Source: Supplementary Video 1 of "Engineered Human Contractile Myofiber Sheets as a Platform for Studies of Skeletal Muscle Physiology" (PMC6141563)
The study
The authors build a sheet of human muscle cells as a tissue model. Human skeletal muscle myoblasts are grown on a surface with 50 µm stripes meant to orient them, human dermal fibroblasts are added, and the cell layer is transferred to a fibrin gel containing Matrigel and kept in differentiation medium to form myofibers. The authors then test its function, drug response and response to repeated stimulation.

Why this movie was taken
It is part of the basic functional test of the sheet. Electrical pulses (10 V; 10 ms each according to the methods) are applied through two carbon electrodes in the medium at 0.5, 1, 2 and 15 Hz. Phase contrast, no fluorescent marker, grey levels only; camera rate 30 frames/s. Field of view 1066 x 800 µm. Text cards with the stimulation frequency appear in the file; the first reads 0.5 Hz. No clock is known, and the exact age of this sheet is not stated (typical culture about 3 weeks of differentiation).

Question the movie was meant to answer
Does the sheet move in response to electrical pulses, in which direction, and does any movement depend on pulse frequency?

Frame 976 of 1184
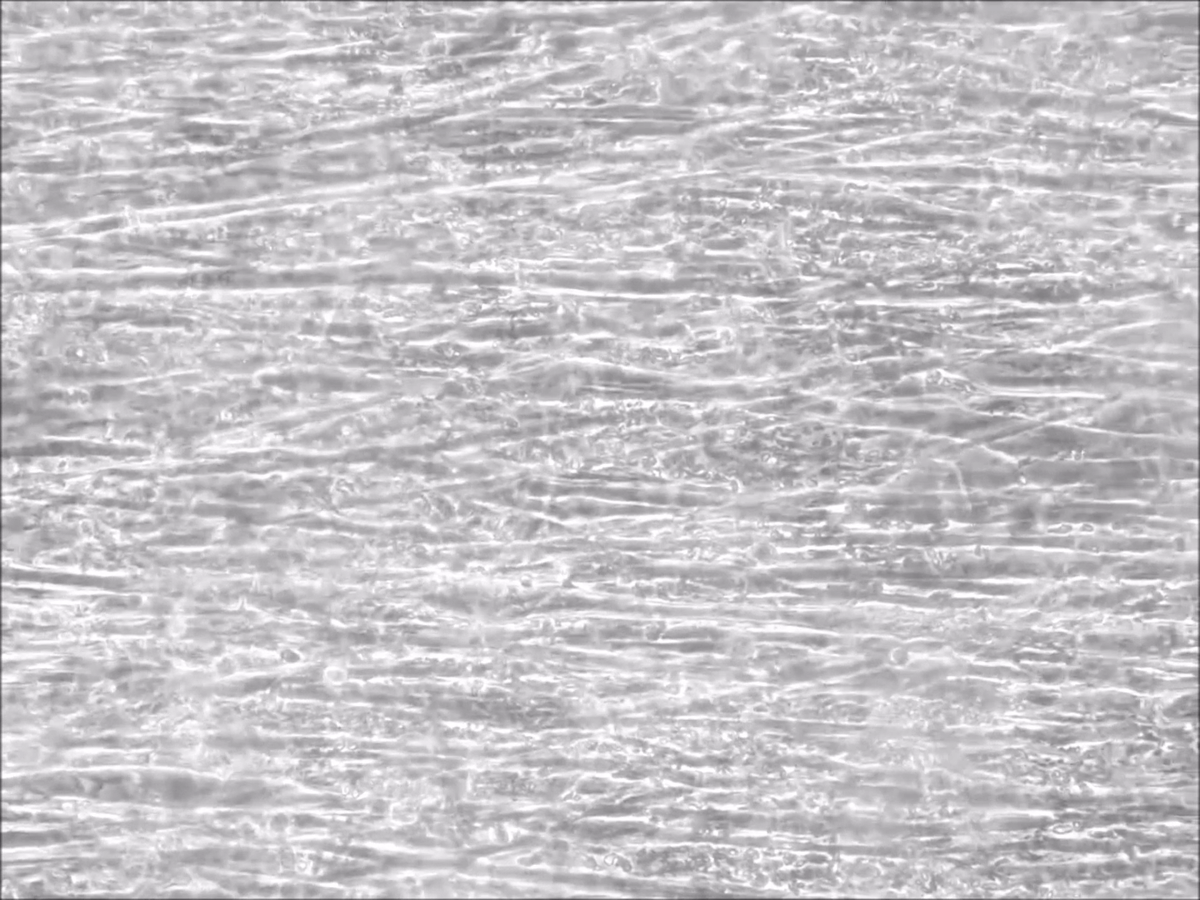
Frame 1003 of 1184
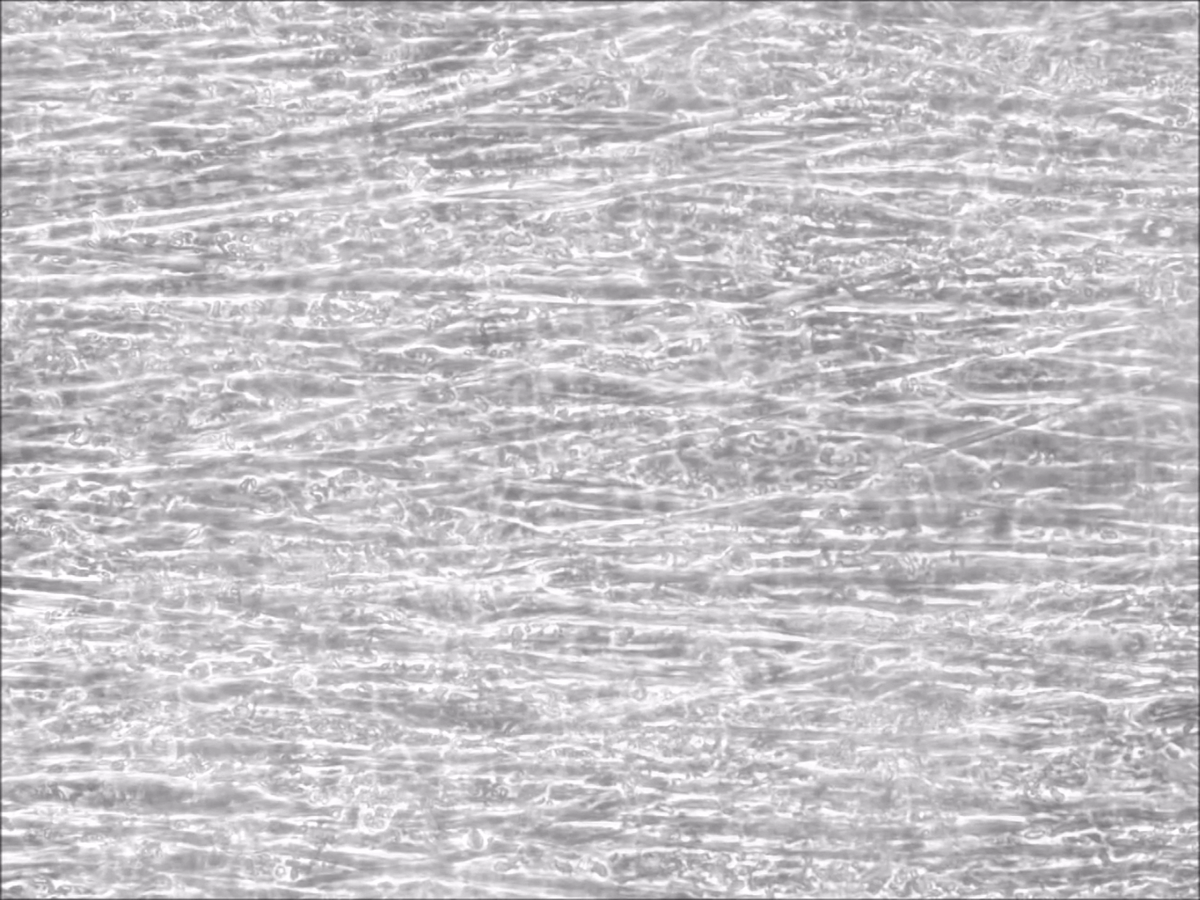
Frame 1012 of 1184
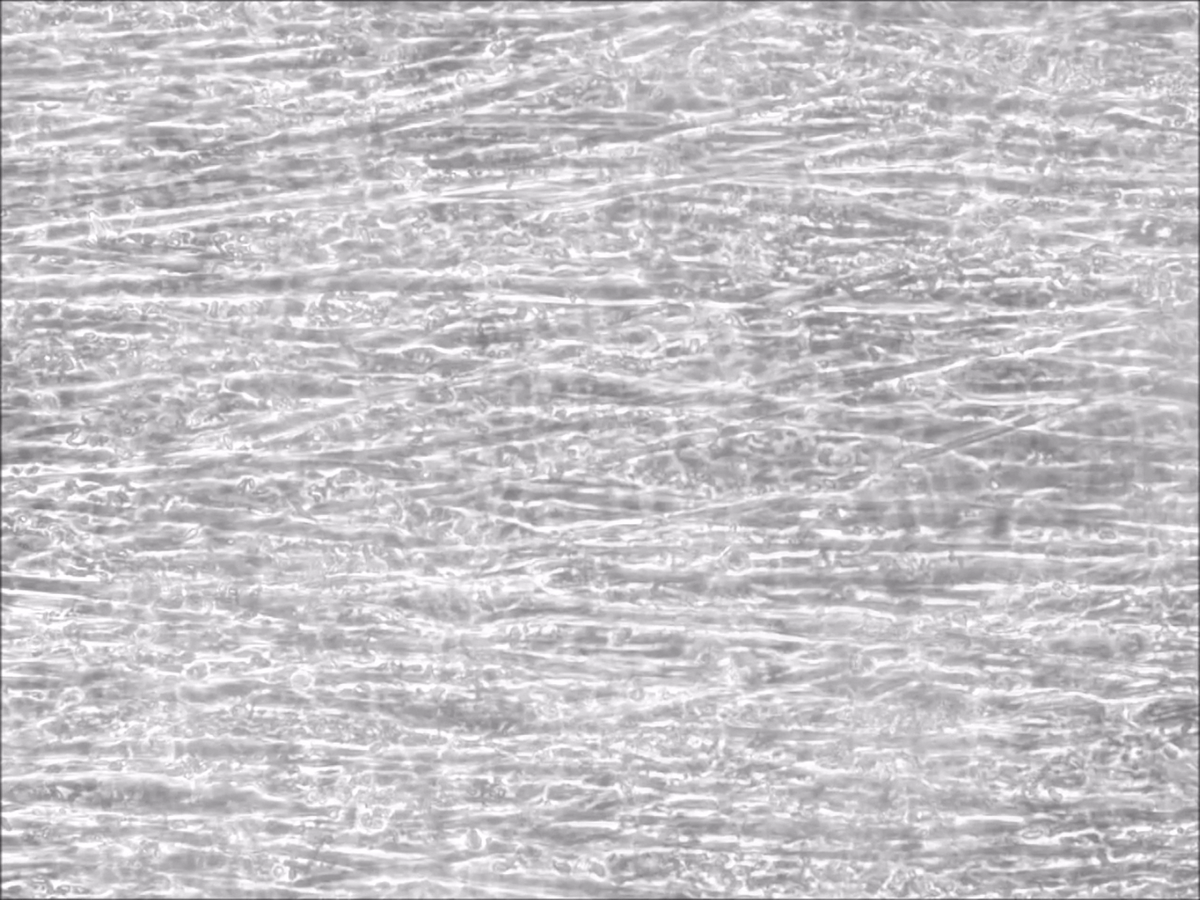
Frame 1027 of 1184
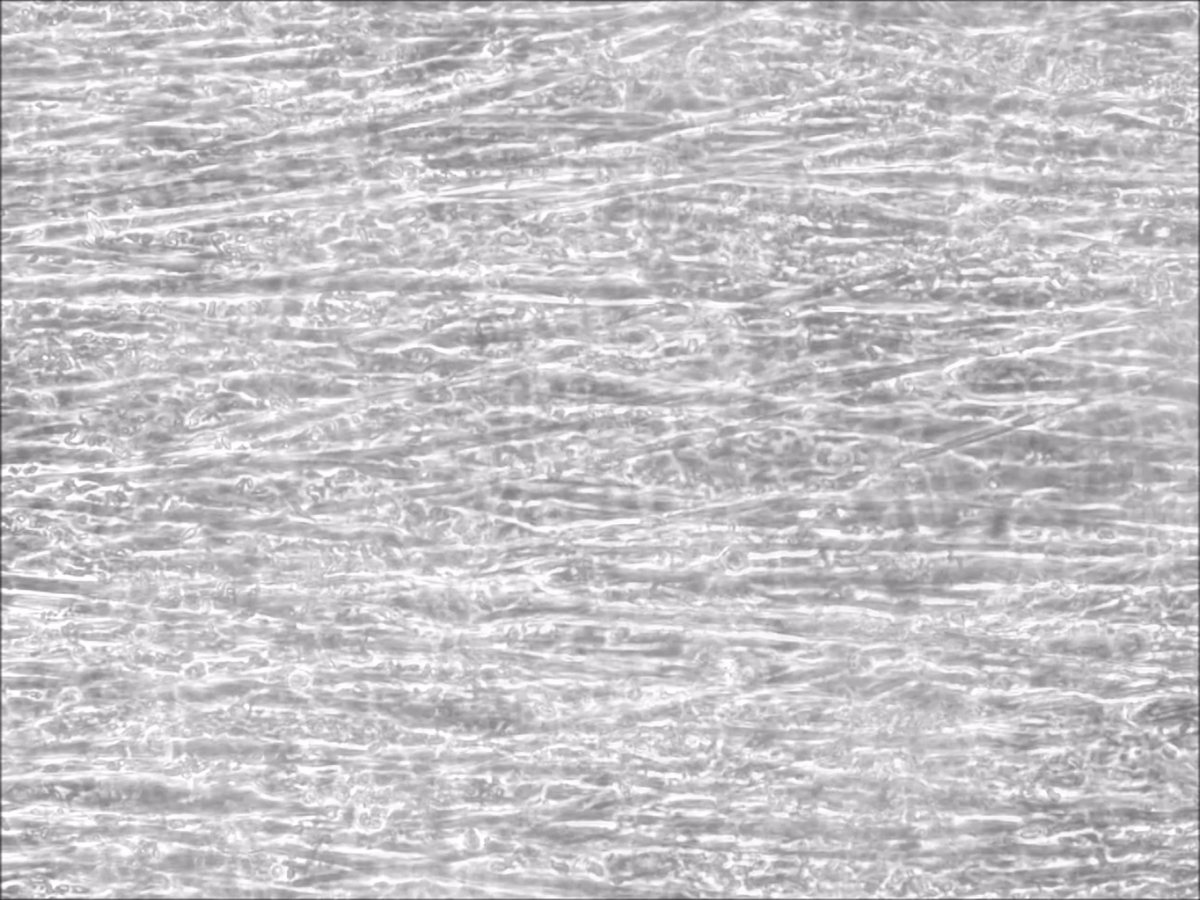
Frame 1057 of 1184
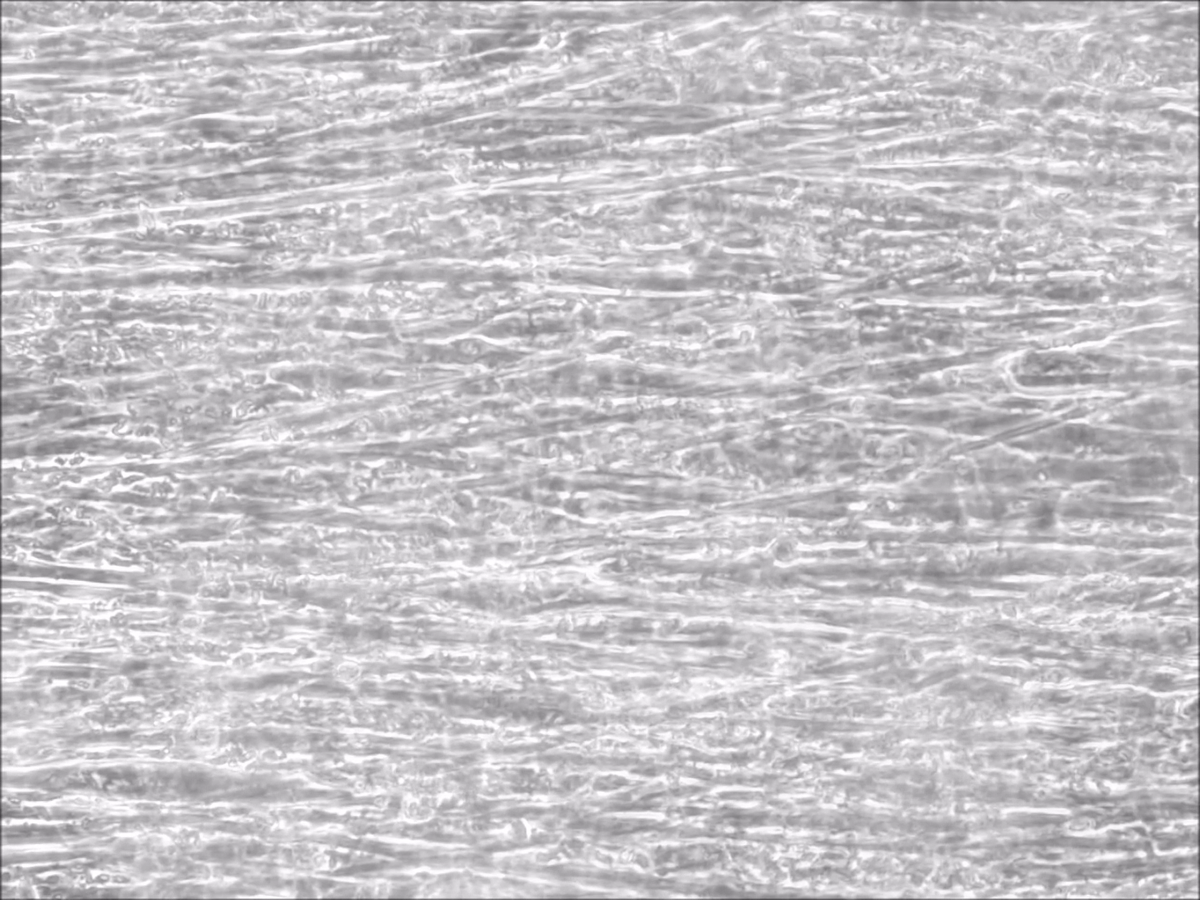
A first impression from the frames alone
A hooked, loop-like outline emerges in stages under tetanic load and stays after relaxation. Seen: the fork enters the field as the sheet is pulled. Between about frames 981 and 1057 a U-shaped outline beside it becomes distinct. It is weak at 1003-1012 and crisp by 1054-1057. It then rides back with the sheet and is still recognisable near the edge at 1120-1177. No comparable change follows the 2 Hz train. Inference: a fiber end or attachment may have slipped and retracted while the plateau was held. Part of the final plateau creep could then be local yielding and not rising force. A strand tilting into focus is a real alternative. The spot lies close to the edge at rest, so its earlier state is poorly sampled.

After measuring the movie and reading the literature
A muscle fiber end draws back during tetanus
During the single sustained contraction filmed in one lab-grown human muscle sheet, the tapered end of one fiber drew back about 40 micrometres from its neighbours in about two seconds, became blunt, and was still blunt when the film ended 4.5 seconds after the sheet began to relax; whether it came loose or tore was not tested.

The tests that would settle mechanism are missing: no membrane dye, no focal stack, no second tetanus and no unstimulated control. What follows is 1 fiber end in 1 tetanus of 1 sheet.

Near the right edge of the field, a dark fiber tapers into a fork beside a small beaded strand. The first reader thought its earlier state was barely sampled, but twitches pull the fork well into view. In 4 of 4 twitches at 0.5 Hz, 3 of 4 at 1 Hz, and the first and last parts of the 2 Hz train, it is tapered with no hooked outline. It is still tapered at 971-975, early in the 15 Hz contraction.

Over the next two seconds the end changes shape. In a kymograph registered to tissue just left of it, a bright rim moves up to 45 px (40 µm) to the right, against the sheet's own motion (33-36 px on the lowest row read). Texture within the end follows by 14.5, 9.3, 3.1 and 1.0 px with distance from the rim, then not at all, while neighbours keep register within about 3 px. The rim slows from about 1027, before the sheet relaxes, so its stop cannot be tied to the end of stimulation. It later returns by 0-11 px, depending on row, and the blunt end remains 4.5 s after relaxation starts.

Comparing rest frames 863 and 1183, the field median match is 0.968, while this site averages 0.746; across the 2 Hz train it scored 0.974. Four other spots also changed across the tetanus, one as strongly, but none could be identified as a fiber end. In Video 2, twitches alone left a few weak spots in one of two comparisons (minimum 0.494).

The best reading is that this end lost its hold, or tore near its tip, and shortened (about 70%). Hypercontraction on a remaining tether (15%) is favoured by the early slowing and partial return. Refocusing (12%) does occur, but should not move texture inside one fiber while its neighbours stay put. Load as the cause is untested. Local yielding as the source of the plateau creep is not supported: four landmarks creep together, opposite to the end.

The paper's text as read, Figs 1 and 2 and its supplement do not report the event; Figs 3-6 were not opened. The other movies contain no tetanus. Evoked contraction is known to detach single fibers in zebrafish, occasionally in wild type. What is left as new is one live time course in human engineered muscle.

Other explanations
A. Focus or tilt brings an existing blunt end into view (about 0.12). For: focus changes (blur at 973-977, sharper from 979); focus differences alone can push spots below 0.6 (863 vs 925, minimum 0.58). Against: rim and internal texture move in the plane while neighbours do not; 863 and 1183 match elsewhere; frame 925, at another focus, shows the taper too. In 863/925 the site itself stays at 0.918. A focal stack is missing.
B. Hypercontraction of the end without detachment, on a still-attached tether (about 0.15). For: compression only in the last 55-60 µm; fine strands remain between rim and beaded cell; early slowing and partial return. Against: the taper does not return by 1183.
C. Overlying fibroblast or fluid space peeling back (about 0.03). For: phase contrast cannot name the cell. Against: the dark body in the U is fiber-like and its texture moves with the rim.
Cause, separate from the event: mechanical load against electrode or electrochemical injury, or late effect of the earlier trains. Not separable with 1 tetanus, always run last.
Splice or compression artefact: rejected, because rim motion is smooth over about 35 decoded frames and persists. The cut between 863 and 917 does not explain it, since the taper is present at 925-975.

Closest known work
Nearest, PMC4096842 (opened, keyword passages): electrically evoked contraction detaches myofibers in zebrafish embryos, in 60 of 79 Tsp4b-deficient animals and an occasional isolated fiber in 16 of 68 wild type; fibers stay intact while the junction separates. Same: evoked contraction can pull off single fiber ends, even in normal muscle. Differs: fish myotendinous junction in stained embryos; no retraction time course in the passages read. Left as new: one live time course of an end drawing back, in human engineered muscle, in one sheet.
PMC6858319 (opened, keyword passages): live tracking of detached, hyper-contracted fibers in lama2-deficient zebrafish; membrane intact, many reattach. Differs: genetic disease, minutes to days.
PMC4337710 human myobundles (abstract only): twitch and tetanus; abstract does not mention fiber retraction.
PMC6389954 (abstract only): stimulation remodels matrix of engineered muscle, tissue level.
PMC6141563 (source, opened): not reported.

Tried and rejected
Landmarks at the right edge leave the field at rest and the tracker sticks near x=1169, so tracks before 967 and after about 1065 in a check are invalid there; replaced by a registrar left of the site. Chained tracks match poorly at onset (967-971), so before/after claims rest on rest frames and direct views. 925 vs 1183 is confounded by focus (median 0.908, site mean at percentile 3.5), so 863 vs 1183 was used. Video 3 maps are dominated by shift beyond the search window. The claim of several fiber-end failures was dropped: 0 of 4 other spots could be identified. The claim that retraction stops because stimulation stops was dropped: the rim slows earlier, and the stimulus end is not marked in the movie. Searches for fiber tearing in cultured or engineered muscle listed no matching report; weak evidence of absence.

